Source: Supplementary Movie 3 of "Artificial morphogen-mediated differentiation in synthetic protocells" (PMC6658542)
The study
The authors make arrays of membrane-free coacervate micro-droplets, used as artificial cell models, and test how their form responds to added chemicals called artificial morphogens, either mixed evenly or supplied as gradients. There are no living cells. The droplets are made of the polycation PDDA and ATP.

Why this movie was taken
It belongs to a series at different doses of the polyanion POM (sodium phosphotungstate), which can bind PDDA. Droplets were formed in a square grid by acoustic standing waves on PEGylated glass and washed; the sound field was then switched off. POM solution (500 µL, 40 mM; final 20 mM, a high dose in the series) was stirred in so that all droplets met the same concentration, with no gradient. Single-panel greyscale optical microscopy, no fluorescent marker. Playback is 90 times real speed; no clock or scale bar is seen in the supplied frames, and frame interval and exact time of addition are not given. For the arrays in general, mean droplet diameter is about 68 µm and centre spacing 110 µm.

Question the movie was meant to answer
Does the shape, size or internal appearance of the droplets change after 20 mM POM is added, and if so, how and when?

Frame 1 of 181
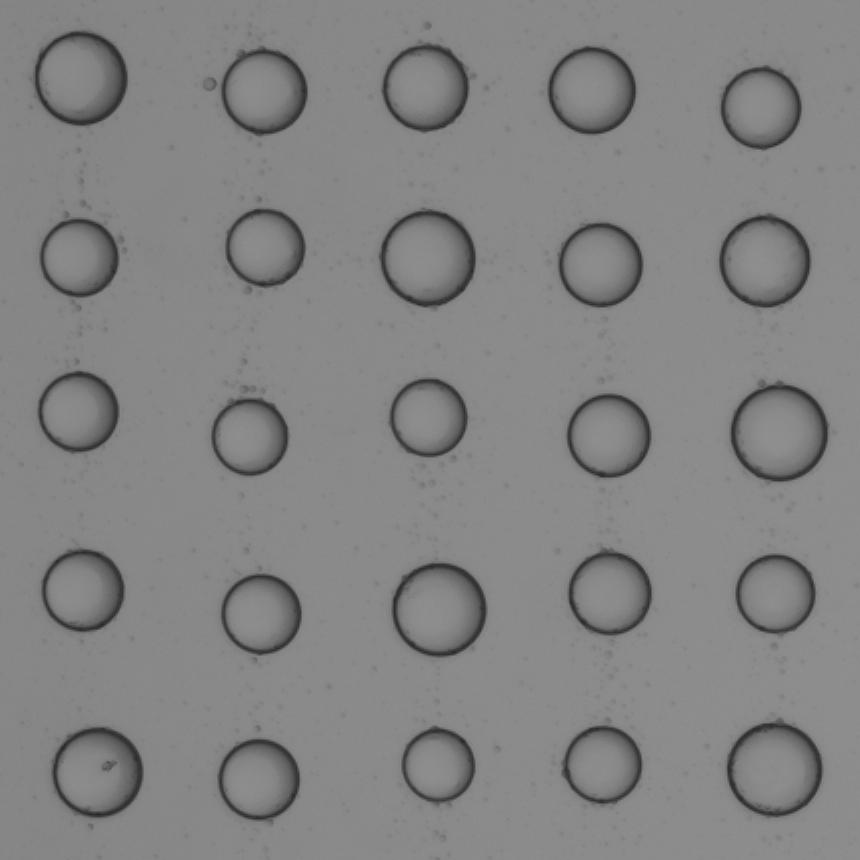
Each droplet is a membrane-free protocell: a liquid coacervate in which the long polycation PDDA is held together with ATP by many weak, exchangeable charge pairs. Because no membrane or skeleton sets its shape, interfacial tension should pull it into the roundest form available, and small molecules can pass between droplet and water. Acoustic nodes gathered the coacervate into this grid. With the sound off, the droplets stay in place, resting on PEGylated glass that probably limits wetting.

The experiment asks what happens when POM, a multivalent polyanion, meets every droplet at once. It could compete with ATP for PDDA; in other coacervate work, such exchange builds a POM-rich shell at the surface and can hollow the droplet into a water-filled vesicle. With no gradient, any response should be roughly symmetrical around each droplet.

Here the droplets still look like simple, relaxed liquids: all 25 are round, with a smooth dark rim explained by refraction at a curved edge, and even interiors without vacuoles, apart from one enclosed speck. They differ modestly in size, and tiny satellites, probably uncollected coacervate, lie between them. No POM effect is evident, although the frame cannot show whether POM has already arrived.

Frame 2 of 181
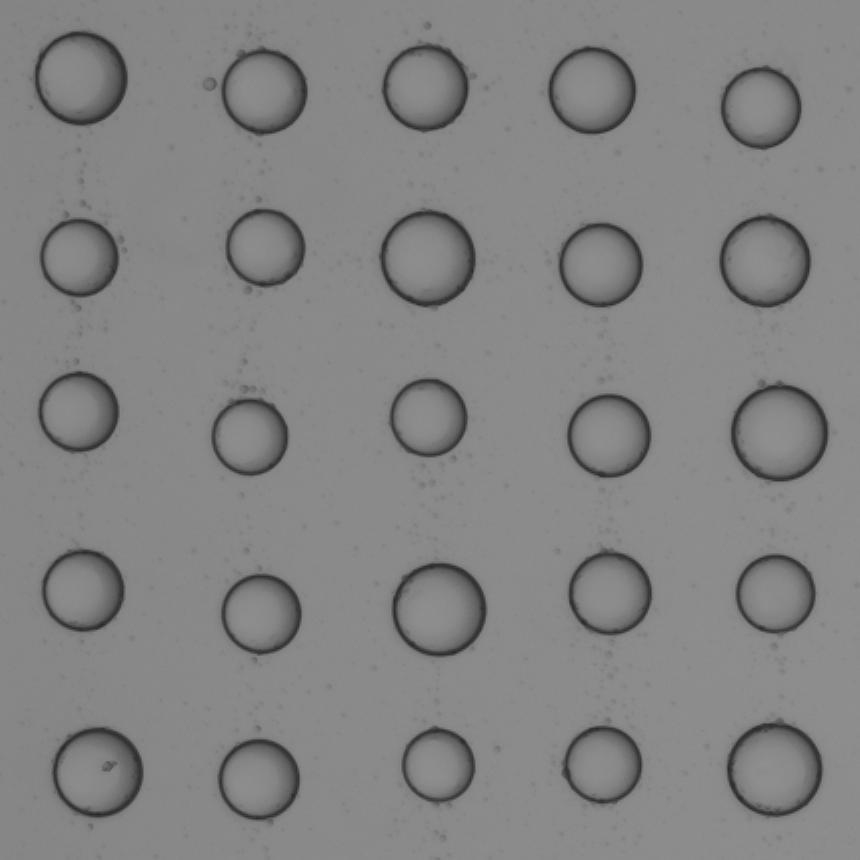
The protocells did not visibly change over this single frame step: all 25 keep their diameter, round outline, smooth rim and clear interior, and even the small satellites touching some of them have neither fused nor drifted away. The droplets are therefore holding a stable liquid state on this timescale, with no sign yet of a shell, swelling, shrinkage or vacuoles.

The still satellites say little about the surrounding water, because many may be stuck to the glass. The stillness could be a moment before POM reaches the droplets, or one after mixing but before PDDA–POM binding has altered them enough to see. The first is more likely: arrays of the same study given 0.5 to 2 mM POM also open with several unchanged frames and then contract suddenly. An early exchange of ATP for POM at the surface could still go unnoticed without a fluorescent marker. This pair serves best as a baseline for later changes.

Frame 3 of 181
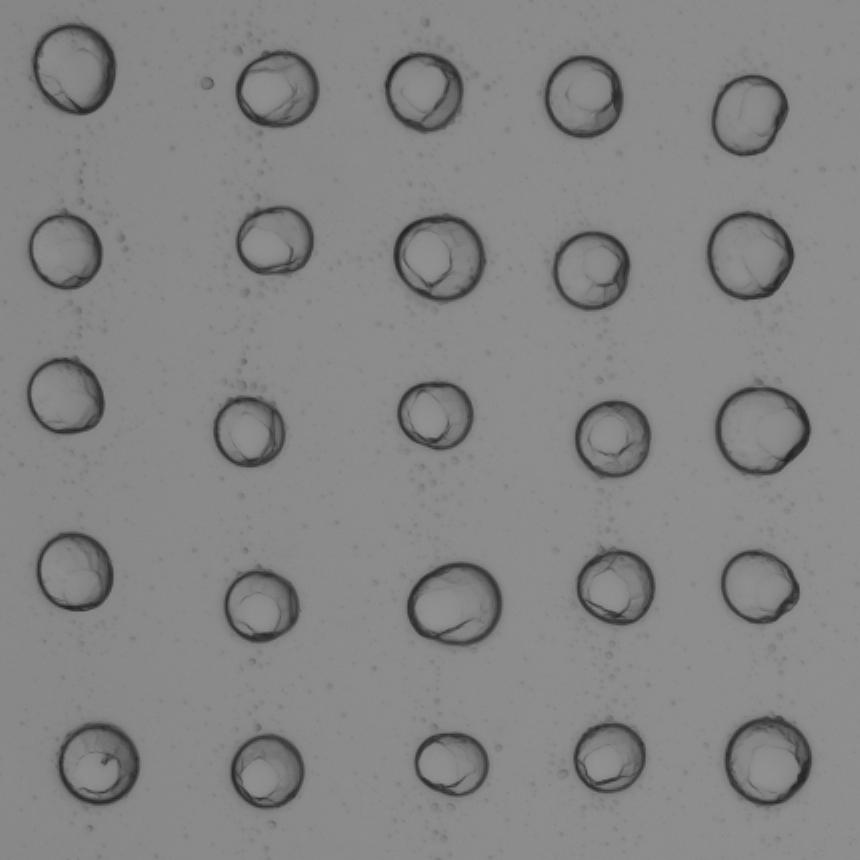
POM has evidently reached the array: within one frame step, all 25 protocells stop behaving as simple liquids. They narrow by about 6 per cent on average, nearer a tenth across the short axis, their outlines are dented or angular, and creases cross their once-smooth interiors. A liquid surface would pull itself round, so these folds point to a solid-like skin, probably PDDA crosslinked by POM as it displaces ATP. The shrinkage suggests tighter complexation and loss of water. It cannot explain the folds alone: in the same study's 2 mM array, droplets contract by about 9 per cent yet stay smooth and round. The higher dose probably sets a stiffer skin before the body finishes shrinking.

I expected symmetry, but each droplet distorts to one side. The pale, crease-bordered patch stays near the droplet's original centre while the body shifts away, so it is probably the base, still stuck to the glass, rather than a vacuole. Stirring may have pushed the bodies over anchored bases as the skin set, but the middle and edge columns mostly shift opposite ways, so one uniform stream is not enough. The frame interval is unknown, so the true speed remains uncertain.

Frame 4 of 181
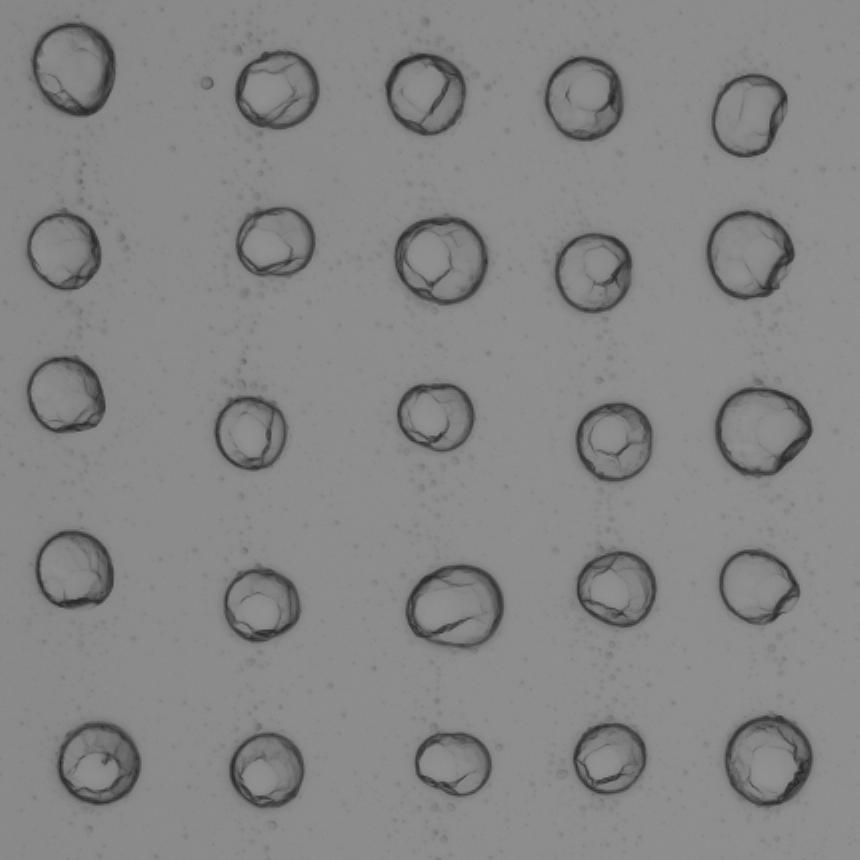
The protocells' new skins keep buckling, but along folds that already exist. Creases stay in place and sharpen: around several pale patches they become angular, and in one droplet they join into a Y running from the patch toward the rim. At the edge of the array, shallow dents become deep notches. A liquid surface would erase such folds, so their persistence and growth support a solid-like, probably POM-crosslinked PDDA skin that bends where it is already weak.

The drive now seems to come from within the droplets, since the bodies hardly shift any further while the folds deepen. Nearby satellites cannot confirm this: they stayed put through the previous, violent step too, so most are probably stuck to the glass and would not report a current. My earlier link between buckling and shrinkage looks weaker, because folding deepens while the outlines widen slightly, by about 1 per cent. The skin may be gaining area as POM binds, or the droplets may be flattening; a view from above cannot tell. The change is much smaller than in the previous step, and no interior vacuole is clear.

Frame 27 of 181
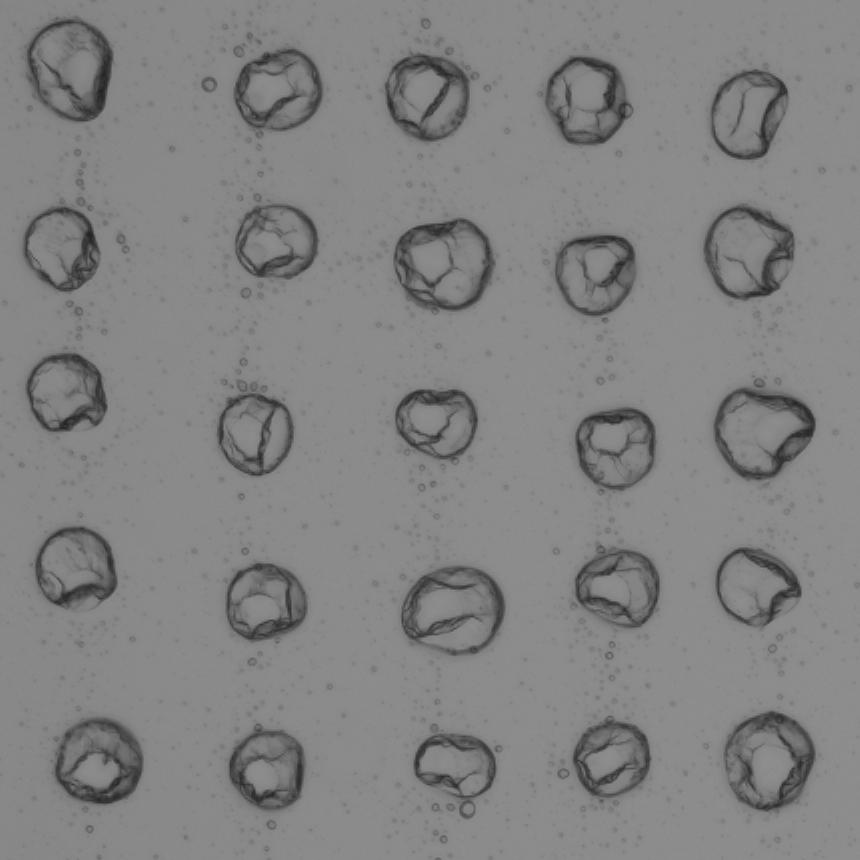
The protocells' skins are settling into permanent folded shapes, with the fastest change early in this interval and only slow deepening afterwards. That slowdown would fit POM building a barrier that hinders its own entry, though a stiffening skin could also explain it. The old creases have become broad, dark ridges, probably from steeper folding, thicker skin or both, and flattened or indented sides give several droplets heart or bean shapes.

Most droplets keep their overall width or gain a few per cent, so buckling now proceeds without obvious further shrinkage. At some notches along the array's edges a thin, pale flap spans the gap, as expected if the body's edge folds inward over a base still held to the glass.

Many satellites now look like larger, clearer rings but stay round. They may be swelling or becoming small vesicles, although settling into focus could contribute; small shells also resist buckling better. The large droplets still show no definite central vacuole.

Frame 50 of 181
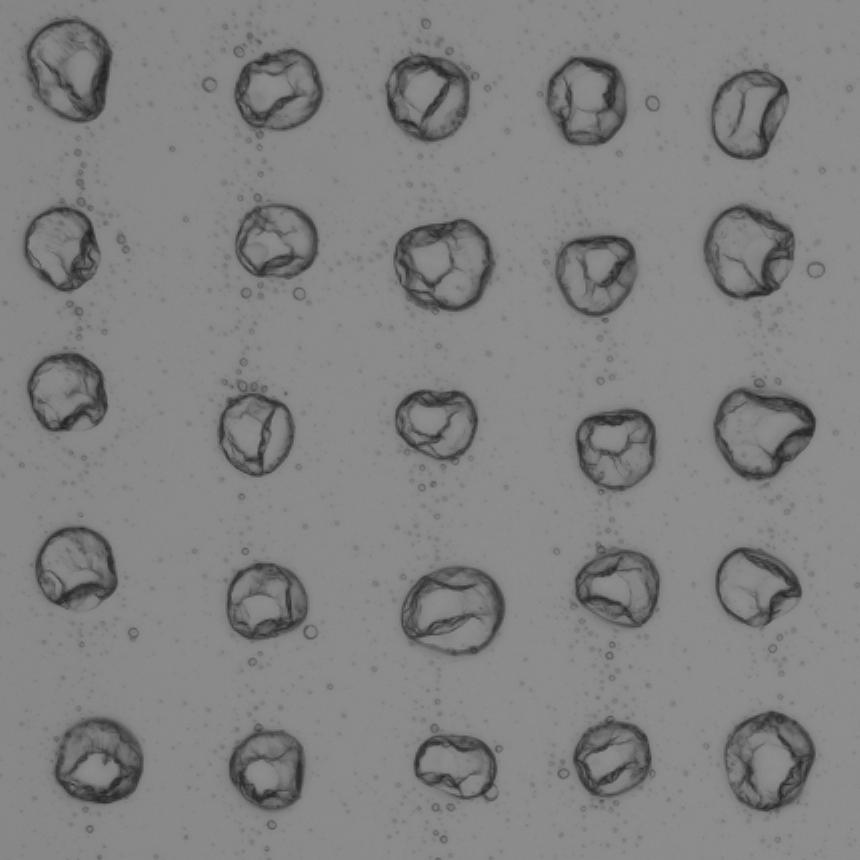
The protocells have reached an arrested shape: creases, notches, pale patches and overall widths match the previous frame in essentially all 25, and even the slow deepening has stopped within what can be seen. The skins, probably PDDA crosslinked by POM, therefore hold a far-from-round form with little sign of relaxing, as a solid would. POM may still be exchanging with ATP deeper inside, which this optical image would not reveal.

Meanwhile several small, ring-like satellites move or newly appear between the large protocells, mostly drifting in the same direction, fastest in the middle of the interval and then slowly. A weak current explains this better than ejection by the droplets, though where the new rings came from is unclear. One leaves a protocell's side without visibly deforming it; another comes to rest against or over a rim and stays round. The absence of fusion fits solid-like skins on both, although they may lie at different heights. The large protocells do not drift, so they probably remain anchored.

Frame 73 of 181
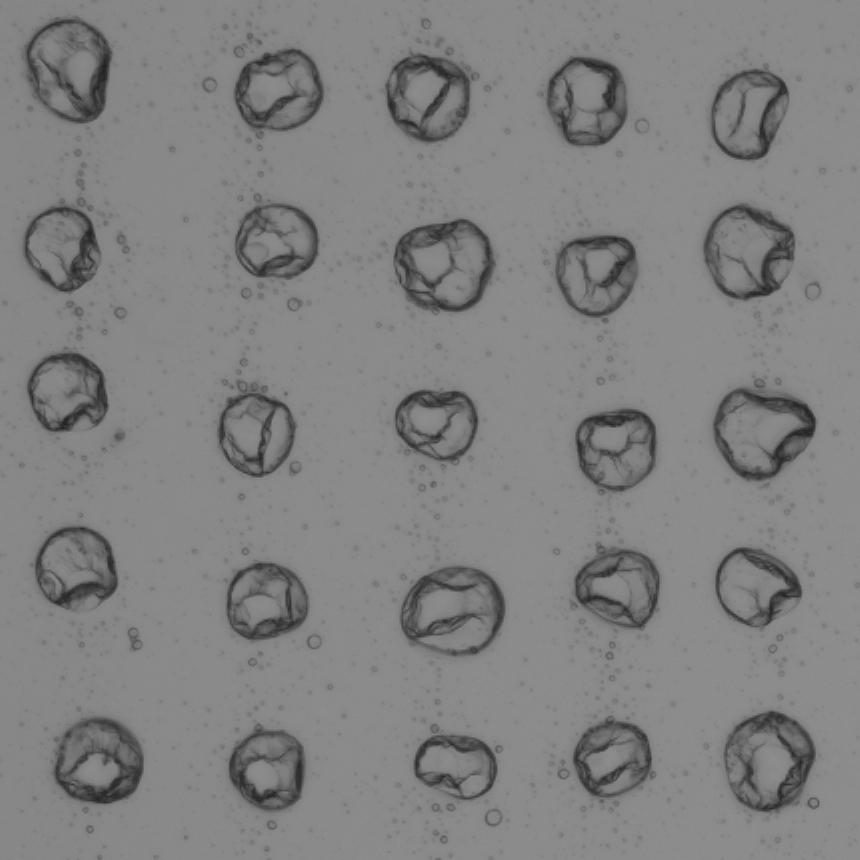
The large protocells remain arrested: the same creases, notches and pale patches persist in essentially all 25, with no measurable unfolding or swelling. Their PDDA-rich skins, probably crosslinked by POM, carry the folded shape without visible creep, so the early buckling now looks like a lasting deformation. Any slower chemistry inside, or a thin hidden cavity, would still escape this view.

Only loose satellites move. Several shift the same general way, mainly late in the interval and by up to about a third of a protocell's width, while others stay put. A weak current acting on unattached rings fits this, with those stuck to the glass left behind. The satellite I described as resting against a rim now drifts free, still round, leaving no visible dent, so it was not firmly bonded. Two newcomers settle beside smaller satellites without merging, which again fits solid-like skins, unless they lie at different heights.

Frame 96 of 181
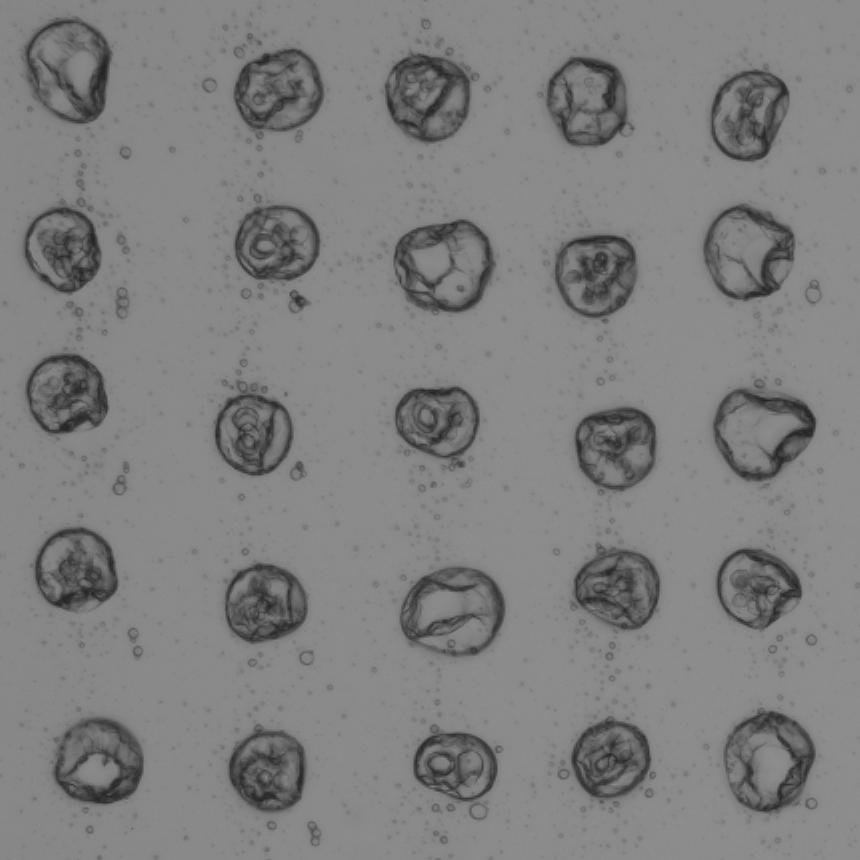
The protocells are now reorganising inside, after a long delay: 17 of 25 fill with rounded, dark-edged compartments. These are probably water-filled vacuoles. In other work on POM-treated PDDA/ATP droplets, vacuoles form because osmotic pressure draws water in beneath the POM–PDDA skin (PMC12462236, PMC6941959), although contrast alone cannot identify the contents here. My "arrested" state therefore described only the outside; change was probably building unseen.

Onset is staggered closely by size. The smallest droplet converts first, at about frame 77, most others follow from about frame 81 onward, and the eight still clear are the eight that began widest. That fits slow uptake through the skin, so that a bigger body needs longer to load, with vacuoles appearing abruptly past some threshold, although differences in skin thickness could contribute.

In the first droplet, many small compartments give way to two large ones, so they probably coalesce, implying a still-fluid interior beneath a stiffer skin. Several converted droplets also lose some of their notching and become rounder, while the array as a whole widens by only about 1 per cent. Rising internal pressure, perhaps osmotic, could push the skin outward, so the folds are not as permanent as I suggested.

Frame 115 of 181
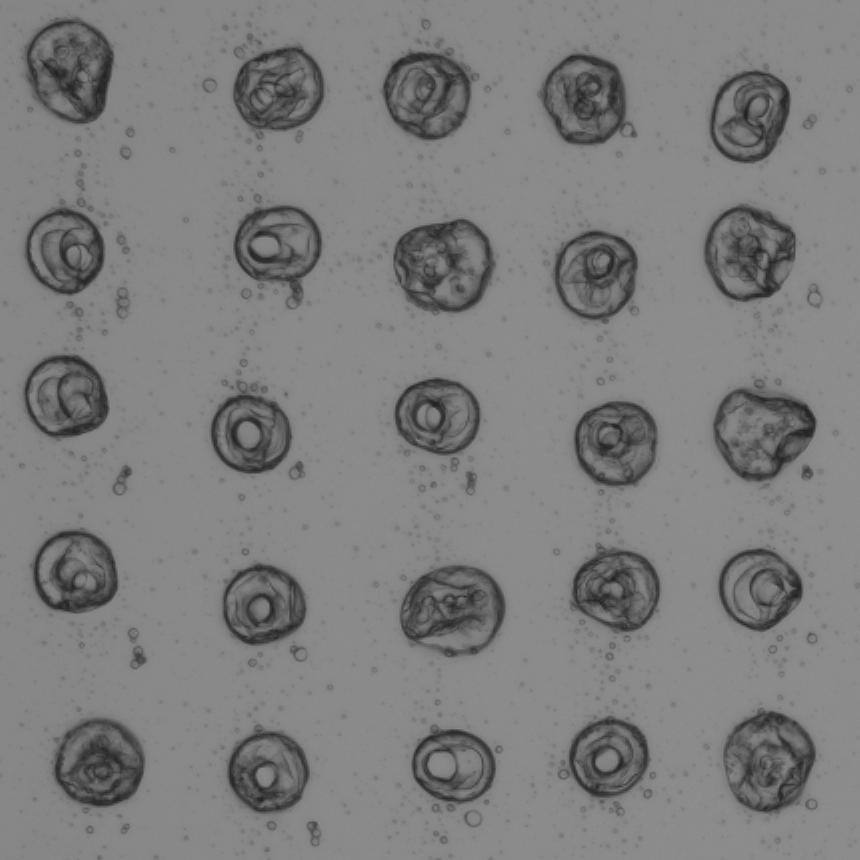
The protocells have now all crossed the vacuole-forming threshold, and those that crossed early are consolidating. The eight bodies still clear before convert one by one, and the big, deeply notched droplet at the array's edge, the widest at the start, is the last, from about frame 110. This strengthens the link between delay and size, as expected if a larger body takes longer to load with POM.

In early converters, clusters of small compartments progressively give way to one or two large, smooth, round ones. Merging probably lowers the interfacial energy between watery vacuoles and the remaining coacervate, so that interior is still fluid. A bright, dark-rimmed disc emerges in many. It lies where the droplet's centre sat before POM arrived, even when the body is displaced, so it probably marks the base stuck to the glass or a chamber pinned over that base, rather than a vacuole free to move.

These same droplets round up, and several notches fill out with a gain in width of only about 2 per cent, while the newest converters keep their dents. That order supports pressure or volume gained inside, probably by water uptake, pushing the skin outward.

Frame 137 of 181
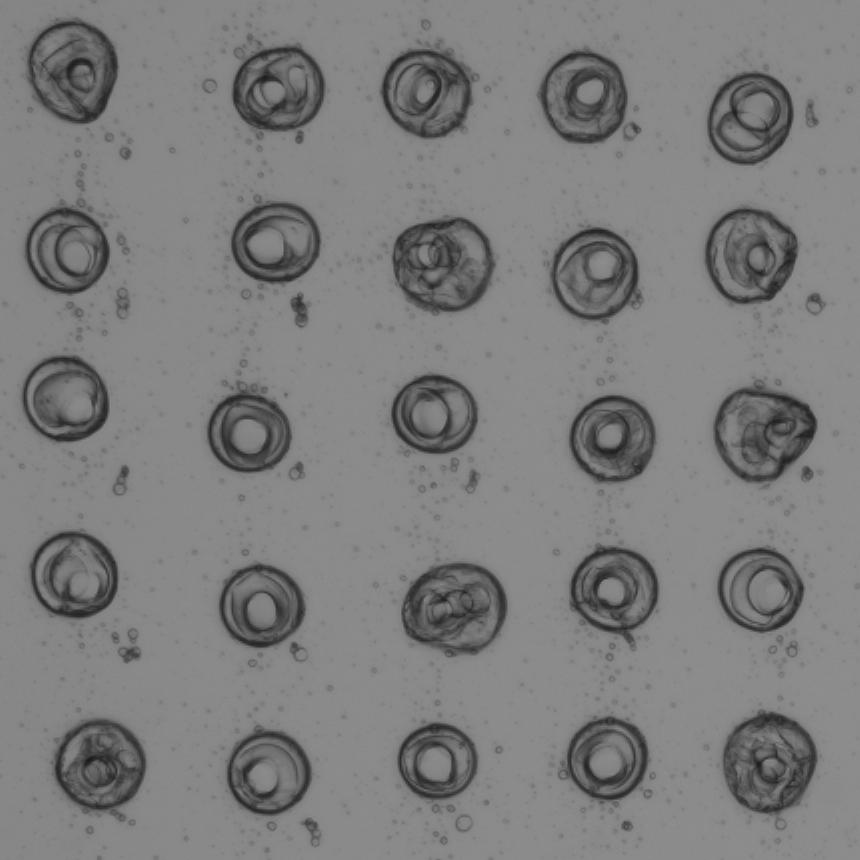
The protocells keep hollowing, probably, as vacuoles merge beneath the skin into fewer, larger chambers. The skins round up mainly along their short axes, which widen by about 4 per cent while the long axes gain less than 2, as expected if probable water uptake inflates a flexible shell.

In many early converters the bright disc widens by roughly a third, but its centre stays fixed over the place where the droplet first sat. It is therefore probably the base on the glass, or a chamber pinned to it. A growing chamber would widen it, and so would a base that spreads or loses its folds, so the widening is weak evidence for the size of the lumen. Merging and the widening shell are better evidence.

One elongated droplet in an edge row rounds late and abruptly, over about six frames: the wall between its disc and a side chamber disappears, its long axis shortens and its body draws back until it is centred over the disc. A thin coacervate partition probably broke, letting the shell relax around its anchor.

The large late converters follow the same path. Some now have a single main chamber, while others still hold overlapping vacuoles, and the most deeply notched keeps a shallower dent. Small satellites mostly cluster without fusing.

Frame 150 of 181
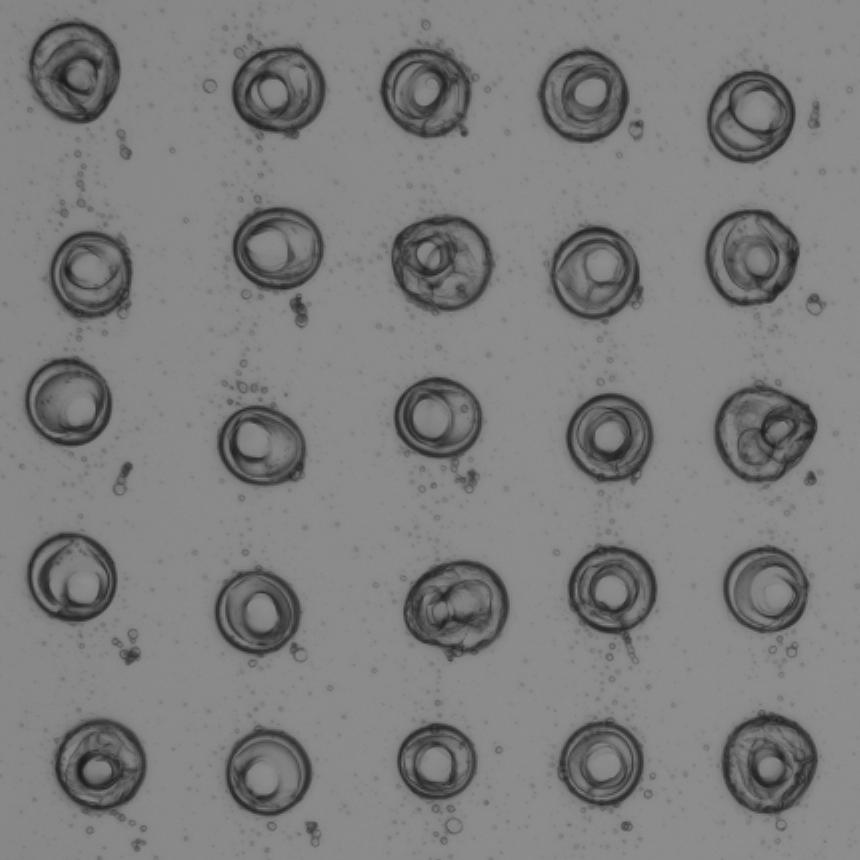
The protocells are still hollowing, fastest now among the late converters. In two of the largest, crowded vacuoles give way to fewer, clearer chambers, and in two droplets at the array's edge the central disc brightens and sharpens as the folded texture around it thins. Coalescence in a still-fluid interior fits this best. Outer diameters gain only about 2 per cent, and the most deeply notched droplet keeps its dent.

Two early converters now also shift on the glass. One moves about a fifth of its diameter in short steps and stops beside a cluster of satellites, becoming egg-shaped toward it, so its shell can still deform and may have adhered there. The other starts slowly, is fastest about three-quarters of the way through the interval and is slowing by its end, having moved nearly 40% of its diameter. Many nearby satellites stay put, and other droplets shift slightly in different directions, so local release from the glass explains this better than current alone. In the first droplet the disc stays over the original footprint as the shell slides past it; in the second it is dragged only part of the way. That points to a base, or a chamber pinned to it, that holds while the shell above leans, although rolling could contribute.

